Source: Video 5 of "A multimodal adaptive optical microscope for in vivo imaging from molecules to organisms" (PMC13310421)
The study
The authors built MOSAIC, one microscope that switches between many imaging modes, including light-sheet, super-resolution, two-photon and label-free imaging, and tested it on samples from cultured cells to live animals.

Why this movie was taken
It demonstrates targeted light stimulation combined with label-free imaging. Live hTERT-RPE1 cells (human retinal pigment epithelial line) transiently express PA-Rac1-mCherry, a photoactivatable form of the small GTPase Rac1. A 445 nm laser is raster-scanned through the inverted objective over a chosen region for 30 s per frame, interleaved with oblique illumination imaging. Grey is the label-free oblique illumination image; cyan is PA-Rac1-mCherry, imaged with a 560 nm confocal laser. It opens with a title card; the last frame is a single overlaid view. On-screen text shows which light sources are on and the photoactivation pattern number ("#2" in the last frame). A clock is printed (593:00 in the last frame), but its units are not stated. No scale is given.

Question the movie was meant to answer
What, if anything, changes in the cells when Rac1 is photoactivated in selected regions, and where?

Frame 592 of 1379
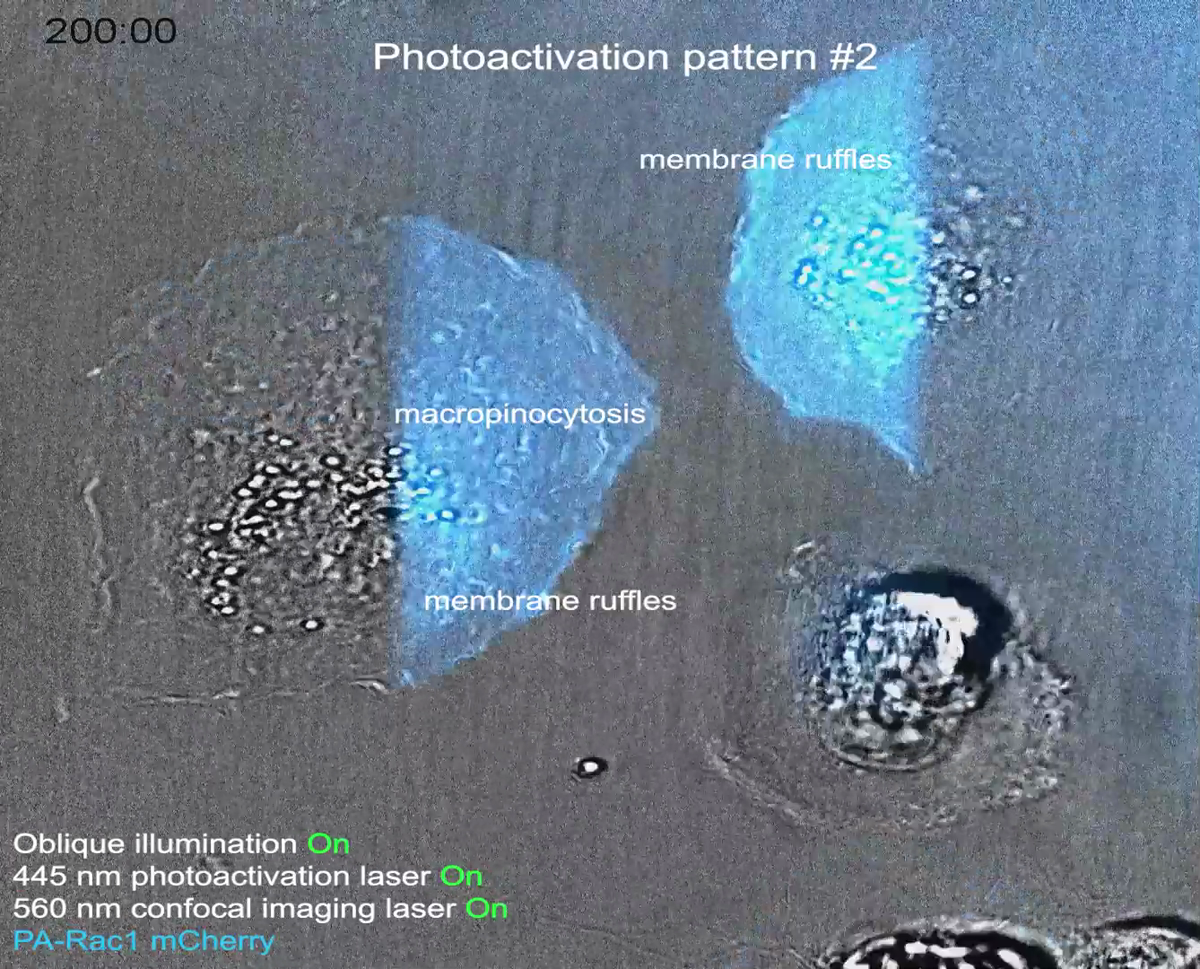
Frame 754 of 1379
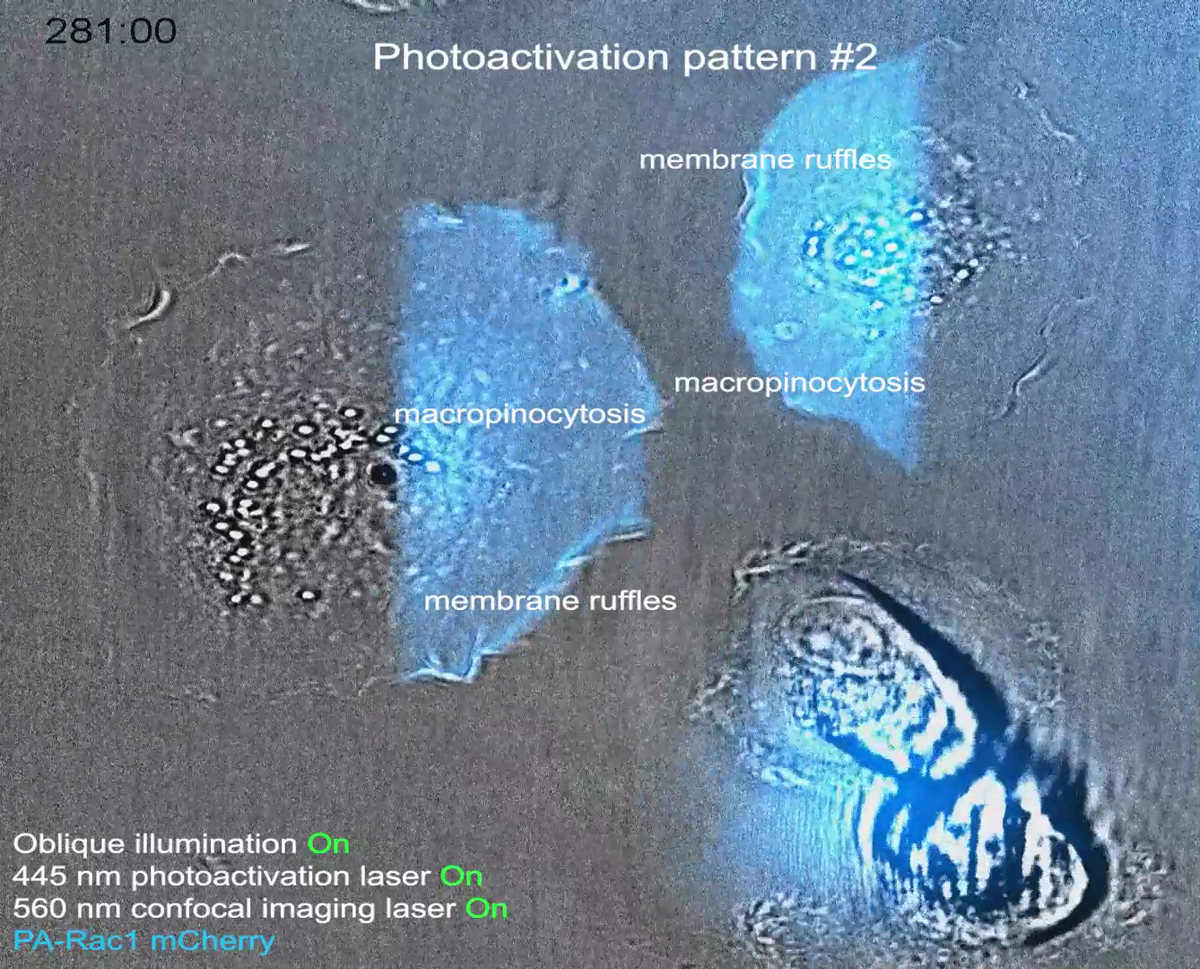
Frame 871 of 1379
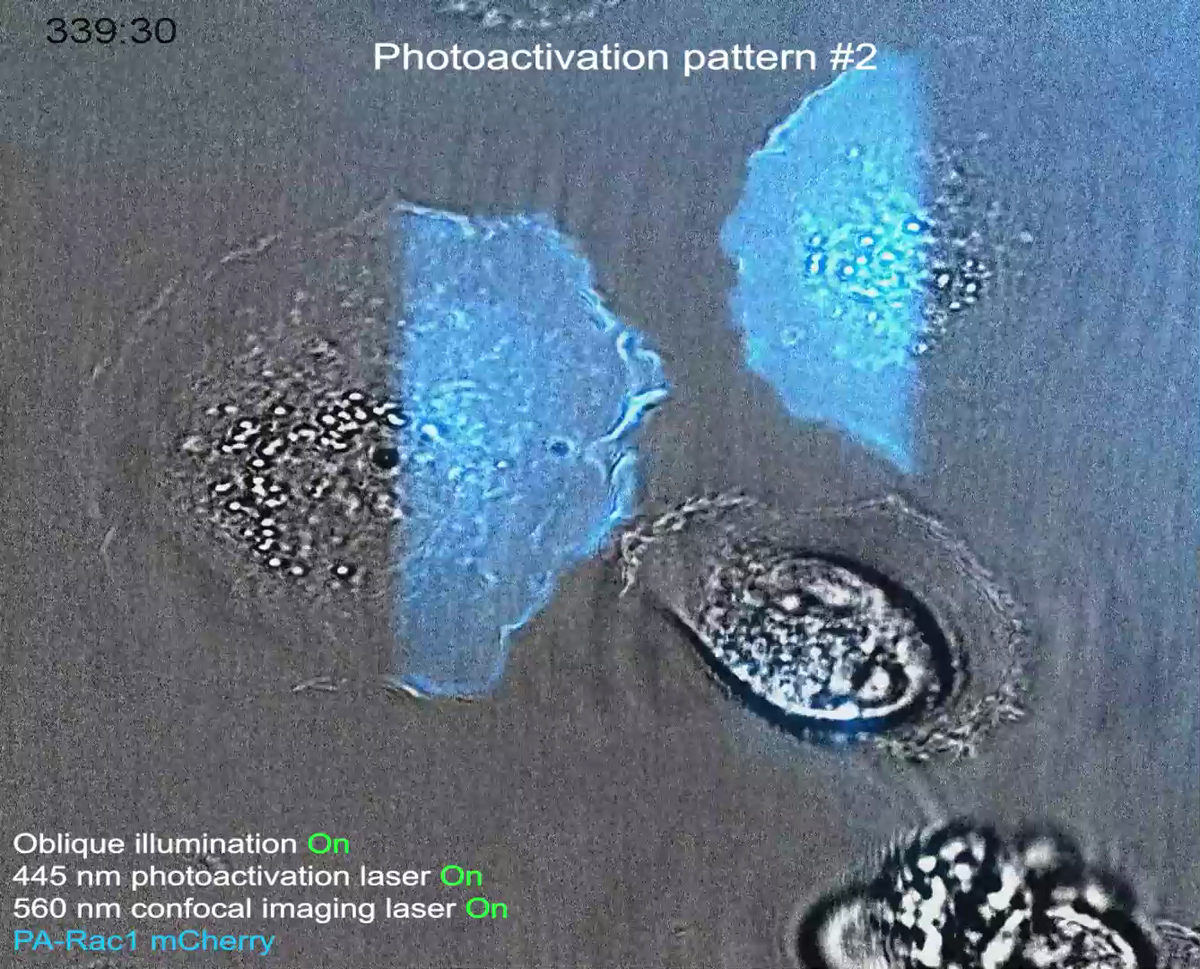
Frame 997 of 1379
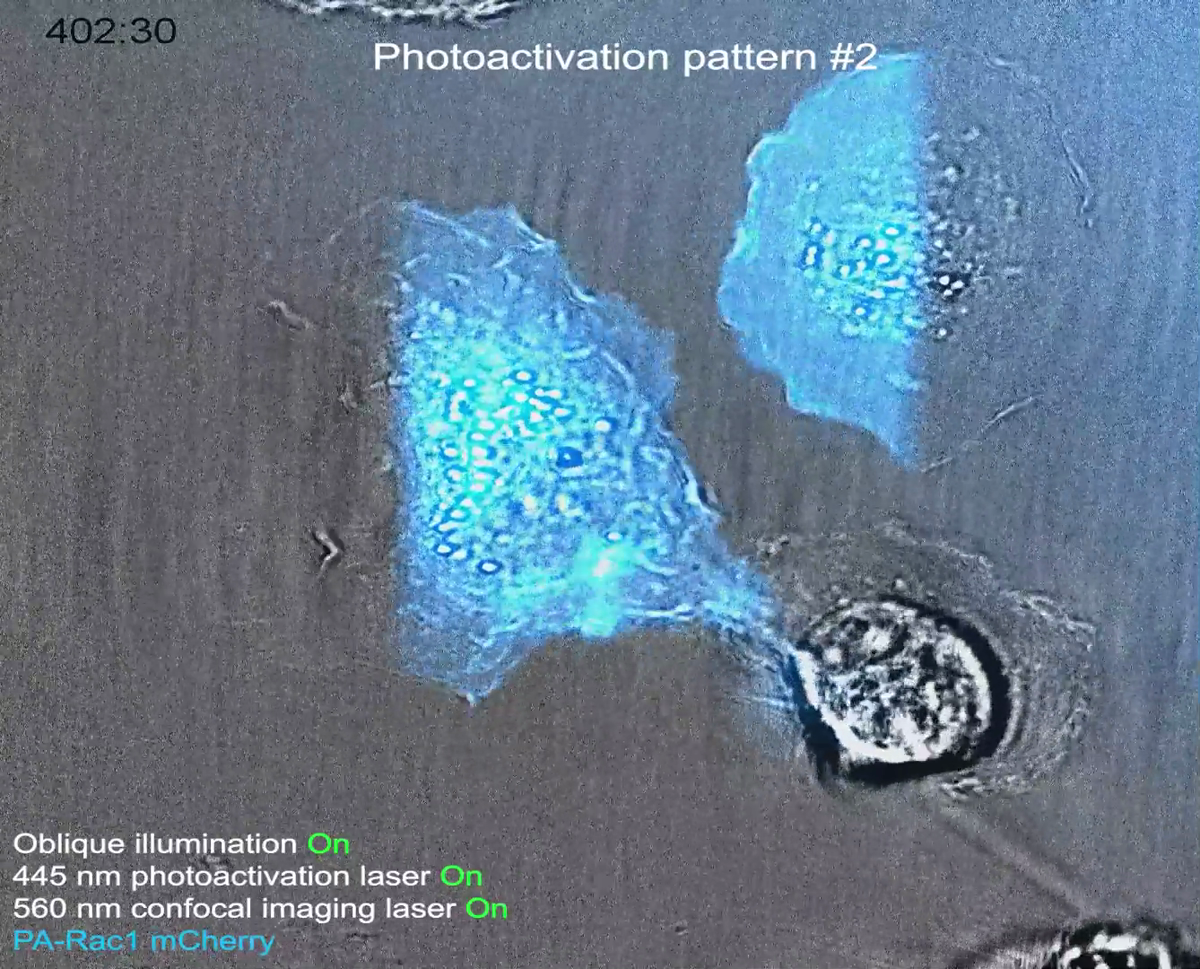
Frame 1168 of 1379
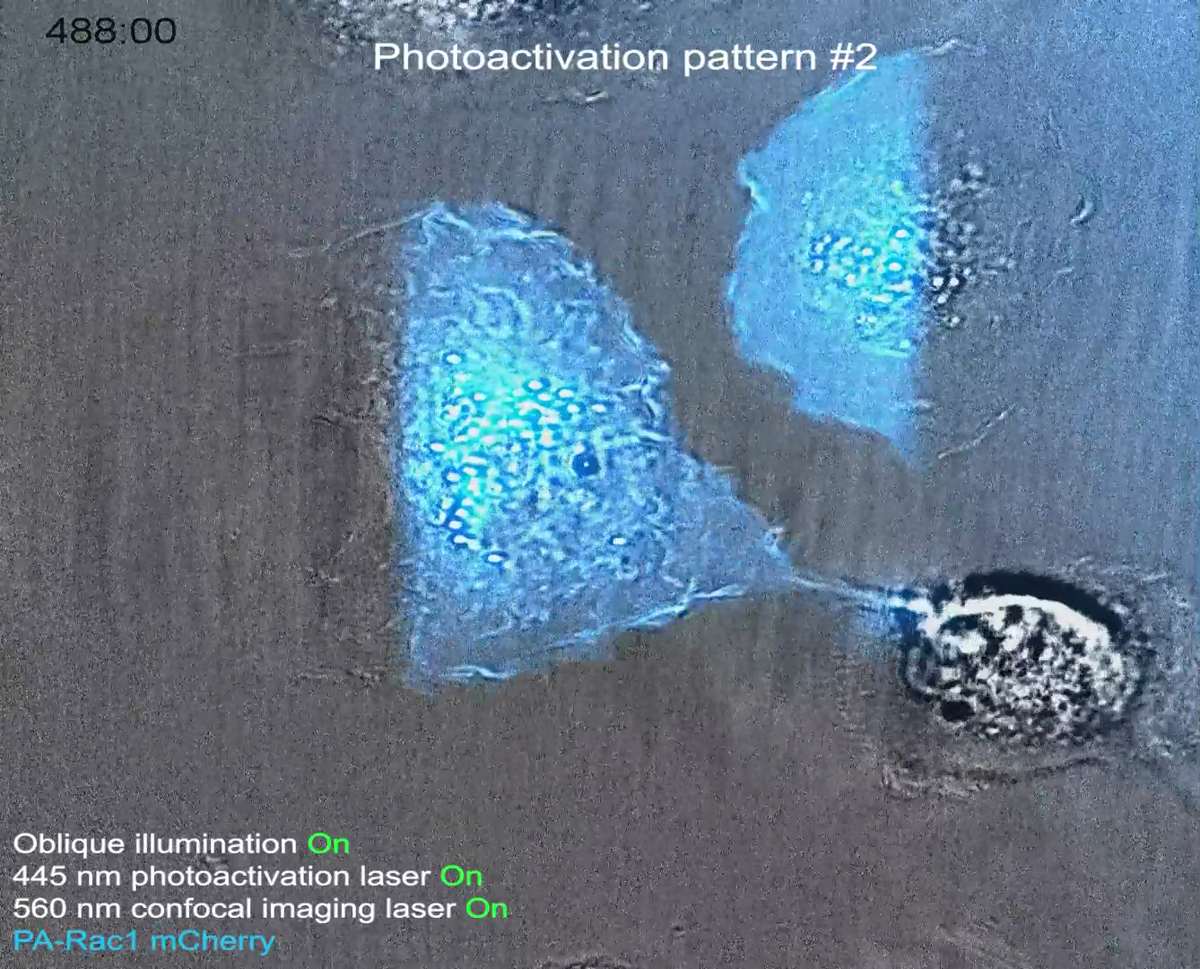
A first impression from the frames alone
A lit cell that ruffled in place for over two hours moves its body only after lasting contact with a neighbour. Seen: from 200:00 to about 353:00 the left cell ruffles on its lit flank but its tip barely advances. After the refractile cell's lamella stays pressed on that flank, folds pile up there, an arm joins the two cells, the rear gives way and the granule-rich body enters the lit half by about 393:30. The upper right cell is lit for as long, makes no such contact and does not move. Inference: Rac1 activity may set a front without giving enough traction, and the contact may provide anchorage or a trigger for contractility. Towing, or a late spontaneous rear release, remains possible. This is one event.

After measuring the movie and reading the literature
A lit cell moved only after neighbour contact
In a single event, one cell whose side was repeatedly switched on with light ruffled with little advance for about two and a half hours, then moved its whole body towards that side soon after a neighbour latched on, although its far edge had begun to weaken before the touch.

This rests on one event in one of two tracked lit cells. The test the first reader named as a refutation came out partly against the interpretation, and the decisive experiments (staged contacts, traction, myosin or cadherin inhibition) cannot be run on this movie.

The observation itself holds. In the second illumination pattern the left cell's right half ruffles for about 150 minutes while its upper flank edge stays at 626-629 px to 340 min; the lower flank creeps forward 20-25 px. The granule-rich body then shifts 196 px, about 25 um on my scale estimate, mostly between 364 and 397 min; a vacuole tracked separately gives 184 px. In the periods checked outside the event the body moved at most 23 px in 30 minutes, and the upper right cell, lit on the same schedule, never exceeded 13 px. Drift is not the cause.

The neighbour's lamella touches the lit flank at about 332 min, leaves, and returns for good at about 351:30. Overlap widens, a bright fold pile forms at 365-371 min, and an arm joins the cells. Break-point fits place strong movement at 358-364 min, with a weaker start near 333-337, around the transient touch.

The rear did not wait for contact. Ruffling along the unlit margin faded from about 11-13 to 8 contrast units between 300 and 327 min and the lower-left margin had begun to recede, before any touch; the middle of the rear margin did not clearly recede, and the upper right cell's unlit margin did not fade. Slow weakening precedes contact; abrupt collapse (371-377 min) follows it.

Simple towing fits poorly. At onset the neighbour's segmented centroid moves towards the lit cell while that cell's body moves towards it; later the neighbour travels about 200 px away, the arm thins to a thread and the body hardly follows. The centroid is mask-based and was not cross-checked. The tether also persisted some 190 minutes without further net movement, so contact is not sufficient for continued migration.

What is seen is order, timing and a closing gap. Tension, anchorage and any causal role of contact are untested. I put about 50% on contact contributing in this cell and 35% on coincidence with a late rear release.

The paper uses the movie for ruffling and macropinocytosis; its text and Supplementary Fig. 13 do not mention translocation. The nearest opened paper, PMC4398973, already shows forward acceleration and tension after lamella contact in colliding haemocytes. What is left as new is one instance in a cell with light-imposed one-sided Rac1: a lead, not a mechanism.

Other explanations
(1) Late rear release from sustained one-sided Rac1, contact coincidental: about 35%. For: rear ruffles fade and the lower-left margin recedes before touch; the body ends almost wholly inside the lit half and stays. Against: the abrupt phase follows contact within minutes; the single comparison cell shows no fading or release over 393 min of pattern 2. (2) Pure towing by the neighbour: about 10%. For: an arm joins the cells and from 371 to 395 min both move right (neighbour +103 px). Against: neighbour centroid moves the other way at onset; the lit cell closes the gap; later the neighbour moves about 200 px right (884 to 1086) while granules gain about 22 px and the arm thins to a thread. Early pulling by the neighbour's contracting lamella is not excluded and overlaps with the best explanation. (3) Phototoxic shrinkage: about 5%. For: about 150 min of repeated 445 nm light. Against: the cell keeps ruffling to 593 min; its lit area rises from about 90,000 to 125,000 px, though part of that is simply the body entering the lit half. (4) Drift, focus or splice artefact: below 1%.

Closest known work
NEAREST OPENED: PMC4398973 (passages). Colliding Drosophila haemocytes couple actin networks through an intercellular clutch, with a forward acceleration phase after lamella contact and tension rising from the rear. Same: overlap, then faster forward motion and a linking structure. Differs: the cells repel afterwards and no Rac1 is imposed; here they stay tethered for hours. LEFT AS NEW: one instance of such a sequence in a cell with light-imposed one-sided Rac1. Also opened: PMC5988567 (passages), neural crest cells lose matrix adhesions near a contact and build tension across it; differs in leading to separation. PMC4029798 (passages), local PA-Rac1 in PC-3 cells gives separable lamellipodial extension and ruffling; same that ruffling need not mean extension; no whole-cell translocation or contact in the passages read. Abstract only: PMC5863766, migration may start by rear retraction, which would make the rival ordinary; PMC7213982, contact following in Dictyostelium, a collective behaviour.

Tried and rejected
Rear-margin detection by leftmost object locked on a static feature near x 44 and was discarded; replaced by temporal-contrast maps and strips. The first cyan-tip measure failed where ruffles and overlap broke the mask; replaced by a smoothed, closed mask. Neighbour segmentation merges with the clump and jumps before about 353 min, so only later values are used; not cross-checked by template tracking. Rear-margin positions after about 367 min are noise because the ridge has vanished; the middle rear band (y450-550) shows no clear pre-contact recession (95-110 px at most times, two outliers at 165), so the early recession is confined to the lower-left margin. 3-sd onset depends on baseline.

